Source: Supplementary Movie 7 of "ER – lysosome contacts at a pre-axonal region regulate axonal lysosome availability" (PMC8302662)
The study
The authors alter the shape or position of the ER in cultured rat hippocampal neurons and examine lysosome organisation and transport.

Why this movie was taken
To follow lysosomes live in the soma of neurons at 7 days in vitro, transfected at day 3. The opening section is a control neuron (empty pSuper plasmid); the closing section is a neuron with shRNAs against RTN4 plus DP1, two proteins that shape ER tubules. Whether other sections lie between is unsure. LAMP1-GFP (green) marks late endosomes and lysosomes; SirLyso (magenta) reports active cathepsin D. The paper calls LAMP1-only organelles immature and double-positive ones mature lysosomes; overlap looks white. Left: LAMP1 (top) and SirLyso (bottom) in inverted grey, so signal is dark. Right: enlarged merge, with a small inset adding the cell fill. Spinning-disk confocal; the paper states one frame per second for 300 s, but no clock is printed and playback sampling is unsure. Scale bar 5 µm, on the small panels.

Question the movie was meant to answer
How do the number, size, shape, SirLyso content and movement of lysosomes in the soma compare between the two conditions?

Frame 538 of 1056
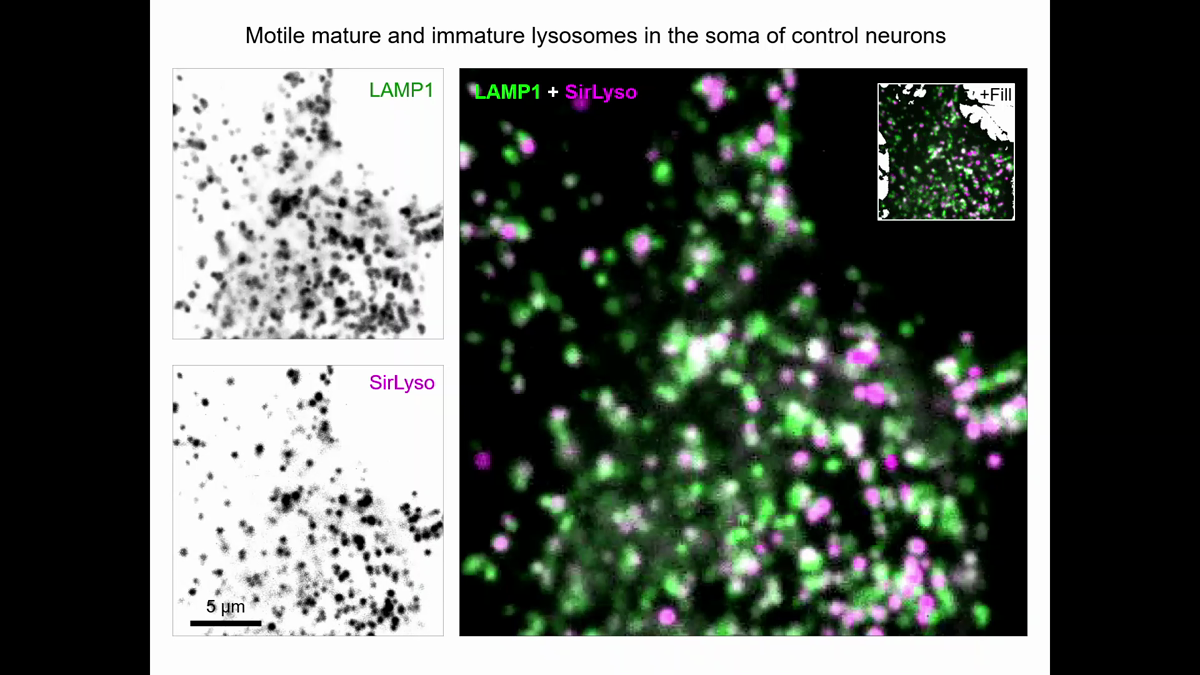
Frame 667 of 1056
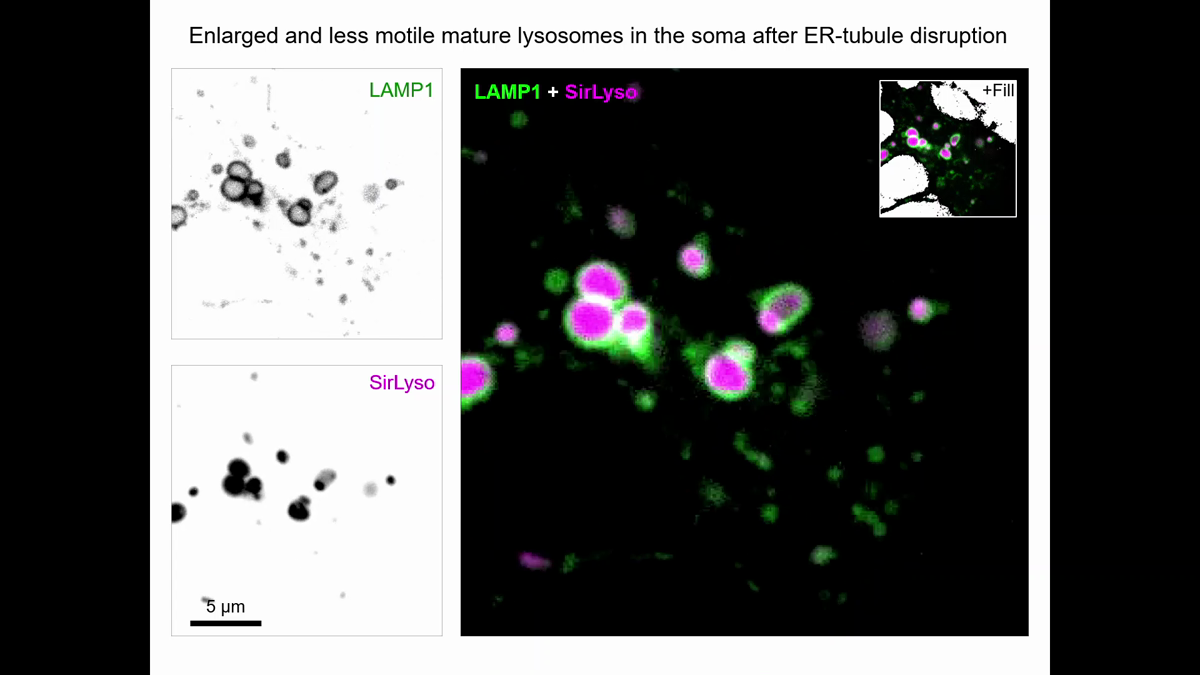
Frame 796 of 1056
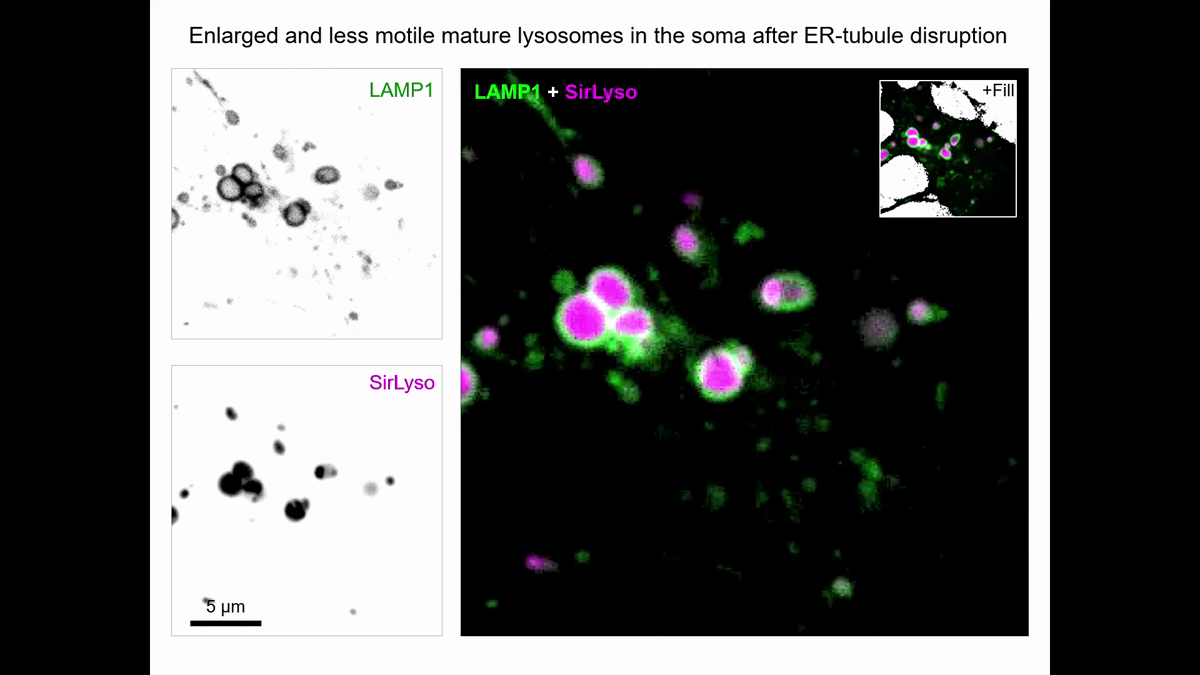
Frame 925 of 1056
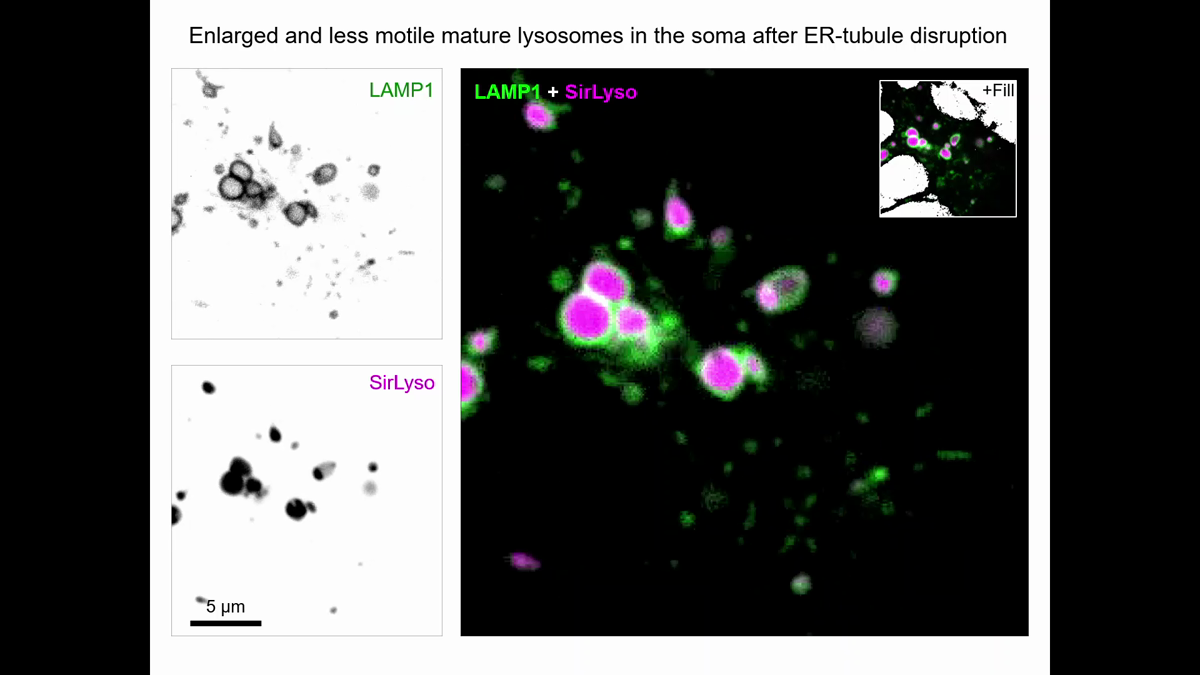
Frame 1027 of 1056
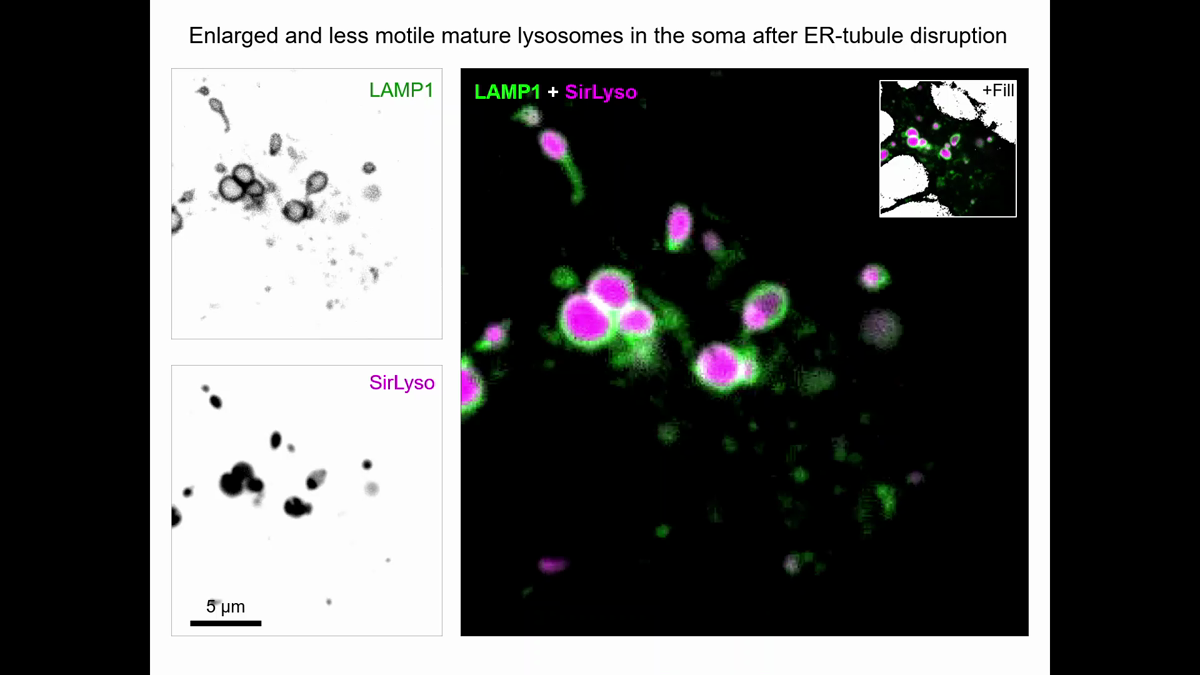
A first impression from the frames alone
A SirLyso-bright end stays distinct and turns with a dimmer lumen throughout the live section. Frames: a compact SirLyso-bright bead sits at one end of a larger, dim lumen inside what looks like a common LAMP1 outline. As the body turns toward horizontal and back (704-792, 909-1027) the bead keeps its place relative to the long axis, so it is not drifting inside. Known: soluble contents of one open lumen should mix within seconds. Inference: either a mature lysosome is docked on a cathepsin-poor swollen one with fusion stalled, or enzyme or ligand is held in an undegraded core or internal membrane. Either would mean that mature lysosomes after ER-tubule disruption are not uniform in content.

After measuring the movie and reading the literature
Swollen lysosome keeps one enzyme-bright end
In one neuron whose ER tubules were disrupted, one swollen lysosome-like body kept a compact patch of active-enzyme probe at the same end for the whole recording while it turned; the paper already shows such patchy signal in still images and by electron microscopy.

After RTN4 and DP1 are depleted, this soma holds a few swollen lysosomes. One, right of the trio, is an oval about 1.9 by 1.5 µm with a compact SirLyso bead of about 0.8 µm at one end and a dimmer lumen. Everything below concerns that one body in one cell.

The tests that would decide its structure (photobleaching one end, a z-stack, a fluid tracer, electron microscopy of this body) cannot be run on the file. What can be tested is persistence and turning, and both hold. The bead was found in 226 of 226 distinct frames, about 2.3 times brighter than the remaining lumen on display, with no decline; clipping limits how exact that ratio is. Its bearing swung about 80° and partly returned. When the outline was clearly elongated, the bead sat within 30° of an axis end in 97% of 118 frames, although the angle correlation was only 0.57. Near frames 845-870 and 960-980 the axis leaves the bead, so the bead is fixed to the body rather than to its momentary long axis.

The LAMP1 channel adds a detail. In the first third there is almost no LAMP1 between bead and lumen. From about frame 680 a ridge appears, becomes comparable to the outer rim, and weakens again after frame 920. The trio's walls, used as control, are plain throughout, so field-wide focus drift is not the reason. A wall tilting edge-on, or an infolding, could give this; one plane cannot separate them. The smooth outline, the missing early ridge and the authors' single-membrane description argue for one lysosome with a membrane-rich sub-domain (about 40%); the late ridge at the SirLyso step argues for two apposed compartments (about 45%). That is close to even.

The main point is not new. The authors state that activity in enlarged lysosomes is often compartmentalized and cite this movie; Fig. 3d plots it, and their CLEM assigns SirLyso-rich areas to intraluminal vesicles. A referee doubted the correlation and the authors defended it. That lysosomes here are not uniform in content is therefore published. Stalled fusion is untested; the paper itself emphasises impaired fission. Movie 8 has one roughly similar body, perhaps from the same dataset; Movie 10 has no clear case. Supplementary Fig. 4 was not opened.

What remains new is time: in one body the separation outlasts the recording and survives turning. SirLyso was loaded and washed before imaging and binds its target (established knowledge), so a bound, immobile probe in one lumen would look the same.

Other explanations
1. One lysosome with a sub-domain of intraluminal vesicles or undegraded material holding probe or enzyme, as the paper concludes: about 40%. For: single smooth outline, no ridge early, Fig. 3d profile and CLEM of other lysosomes. Against: the late LAMP1 ridge then needs LAMP1 on internal membrane or an infolding.
2. Two unattached bodies overlapping in depth: about 12%. For: no z-stack, ridge changes with time. Against: joint movement and an 80° swing over the section.
3. Display clipping, focus or bleed-through as the cause of polarity: about 3%. Against: bead and dim lumen differ inside one body and the ratio is stable. The trio's LAMP1 walls and lumens stay constant, so field-wide focus drift does not explain the ridge; a local tilt could.

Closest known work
Nearest: PMC8302662 (the source; passages opened). Same: lopsided SirLyso in enlarged lysosomes of the same knockdown, explained by CLEM. Left as new: only persistence through turning and the late LAMP1 ridge, in one body. PMC5026700 (passages opened): cathepsin-active endolysosomes contain multilamellar membranes and lucent sub-domains; no live polarity seen in the passages. PMC5412567 (passages opened): loss of ER-endosome contact or of an ER-shaping protein gives enlarged lysosomes with internal membrane stacks, including in neurons; no live enzyme map seen in the passages. PMC11498936 (passages opened): slow bridge fusion with content mixing over 1-2 min; no mixing is seen here. PMC12085569 (search abstract only, not opened): hemifused vesicles with an extended diaphragm by cryo-ET; a lead only.

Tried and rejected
First segmentation merged the body with the docked pair at the start and end; replaced by a watershed version. Strict locking to the long axis rejected (frames 845-870, 960-980). Field-wide focus drift as cause of the ridge rejected by the stable trio walls. Steady growth of the ridge not supported: it falls after frame 920. Whether other large lysosomes in this cell are polarised is unsettled: the trio is saturated on display and the dim round body to the right looks uniform. Seconds not used because playback is resampled. Six literature searches gave no closer case than the source.

